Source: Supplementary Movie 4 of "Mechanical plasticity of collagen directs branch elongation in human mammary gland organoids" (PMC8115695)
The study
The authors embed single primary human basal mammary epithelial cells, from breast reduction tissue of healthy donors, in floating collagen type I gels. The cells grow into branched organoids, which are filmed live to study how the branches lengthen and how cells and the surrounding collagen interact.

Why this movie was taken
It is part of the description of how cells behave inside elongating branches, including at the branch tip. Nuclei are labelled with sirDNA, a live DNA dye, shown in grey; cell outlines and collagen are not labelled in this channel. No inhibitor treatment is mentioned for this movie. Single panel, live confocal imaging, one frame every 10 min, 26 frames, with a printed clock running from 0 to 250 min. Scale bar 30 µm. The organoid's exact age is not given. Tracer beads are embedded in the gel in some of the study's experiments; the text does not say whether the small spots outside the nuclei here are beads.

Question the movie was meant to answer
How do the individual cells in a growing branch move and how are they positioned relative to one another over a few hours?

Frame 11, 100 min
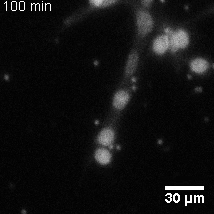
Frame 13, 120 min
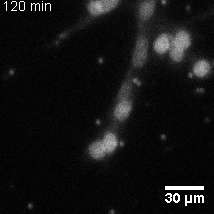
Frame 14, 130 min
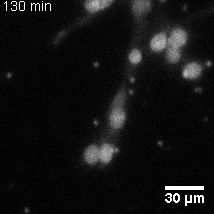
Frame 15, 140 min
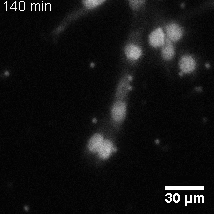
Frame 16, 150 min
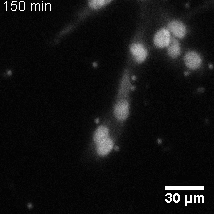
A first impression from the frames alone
A faint protrusion ahead of the tip is visible before the leader exchange and again under the new leader. The notes treat the tip as nuclei only. A very dim tapering haze points into the gel ahead of the tip at about 100-110 min, just before the follower draws level. It is hard to see during the rolling phase. It returns from about 160 min and is clearest at 200-250 min, pointing obliquely from the branch axis, and the new leader's nucleus becomes oblong in roughly that direction. Inference: leadership may depend on which cell owns the forward protrusion and its collagen grip. The follower might already have reached past the leader before its nucleus overtook it. The dye cannot show which cell owns the haze.

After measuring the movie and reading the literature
Faint tip protrusion before and after nuclear overtaking
In the one overtaking event filmed here, a faint one-sided finger, probably cell material, is seen ahead of the leading nucleus of a human breast organoid branch just before another nucleus takes the lead, and a stronger one pointing much the same way is seen afterwards, but the dye cannot show which cell it belongs to.

What cannot be tested comes first. A nuclear dye does not show which cell owns a protrusion, the haze is masked at the moment of overtaking, and this is one exchange in one branch. No other movie opened (0 of 5) allows the timing to be repeated.

The branch is a file of cells whose second nucleus overtakes the first at about 120-150 min. For the first 80 min the light ahead of the lead nucleus falls off as blur would. At 100 and 110 min (2 of the 3 frames before the exchange) a taper appears on the forward-left side, rising from 3.3 to 8.4 counts and reaching about 15 µm against a 7 µm blur floor. It is present in 12 of 12 frames from 140 min on, at 13.0 counts, while the forward-right flank of the same tip is unchanged, 3.6 and 3.6. Its direction stays within 130-160°, and the new lead nucleus lies along it. Beads and an isolated nucleus are steady, but a spike on another branch also brightens, so part of the brightness rise may be focal or dye-wide.

It is probably cytoplasm. In Movies 8 and 11 dim dye lies in fingers ahead of tip nuclei, and in Movie 8 a nucleus occupies one. The other branch of this movie carries such a spike throughout, so protrusions are not special to exchange.

The first reader thought that the follower might already have reached past the leader. The pixels lean the other way: the original leader's nucleus moved sideways onto the haze position at 120-130 min (gel patch 10 to 75 counts). That also explains why the haze seemed to vanish. When it is seen again its end lies near the earlier place, but it then drifts, over a range of about 13 µm in all. A front kept while nuclei change order, and a second protrusion made in the same direction, are therefore both open; the second is slightly more likely. Whether a protrusion has any part in causing exchange is untested.

The source paper reports leader protrusions and exchange separately. Fig. 2b shows coloured nuclei in a blunt outline and Fig. S2 scores nuclear motion. The nearest outside work, PMC4961802, already ties filopodia to tip position in blood vessel sprouts; simulations get overtaking from random motion (PMC4654812). What remains new is a timed description in one mammary branch. Mosaic membrane label with labelled collagen across several exchanges would decide.

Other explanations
1. First reader's idea, the follower owned the early haze: 0.2. For: haze later lies ahead of the follower, whose nucleus aligns with it. Against: early haze adjoins the leader's left side and it is the leader's nucleus that moves there.
2. Two separate protrusions, a second one made by the new leader in the same collagen-guided direction: 0.4. For: dip at 13-14, stronger signal later, haze front drifts. Against: similar direction and position; the dip coincides with masking.
3. Old leader keeps a process beside the new leader: 0.2 (a form of the kept-front view). For: haze along the left flank at frames 17-18. Against: on the new lead nucleus' axis at 22-26.
4. Retreat of nuclei uncovers a constant front: 0.1. Against: frames 1-4 have the nuclear front at 2.9-6.6 px, overlapping frames 22-26 (4.9-13.1 px), with no haze. The reference bead lies beside the branch and may itself be moved by it.
5. Symmetric blur: 0.05, opposite flank unchanged. Second, out-of-focus cell: 0.1, not excluded in one plane.
6. Focus or dye change: likely contributes to brightness, does not give direction.

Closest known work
PMC8115695 (source, opened by passages): protrusive leaders and tip exchange in this system; does not link them in time.
PMC4961802 (opened by passages), nearest outside: in endothelial sprouts, models and mosaic assays in which filopodia formation and adhesion determine who reaches the tip. Same idea that protrusion affects leadership; differs in tissue and in not following one protrusion through an exchange in the passages read. What is left as new is only a timed description, in one mammary branch, of haze before and after an exchange.
PMC4654812 (opened by passages): simulated overtaking from random back-and-forth motion.
PMC6594931 (opened by passages): endothelial nuclei tracked in sprouts, U-turns coupled to tip overtaking.
PMC10760762 (not opened; abstract): leader cells protrude along aligned collagen; no exchange in the abstract.

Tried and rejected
Symmetric blur: rejected by the opposite flank. Nuclear retreat alone: disfavoured by frames 1-4. Isolated right nucleus as blur control: unusable, beads around it. Bead blur shape: contaminated by a neighbour at 30-90°, no tail at 120-330° at 8-13 px. Automatic splitting of touching nuclei failed in frames 16 and 19, and the front in a check uses the merged blob while nuclei touch; my first draft wrongly read its later fall as the old leader's nucleus alone. Fixed window for the other branch's spike replaced by a bead-stabilised one. Movies 1 and 7 too coarse.

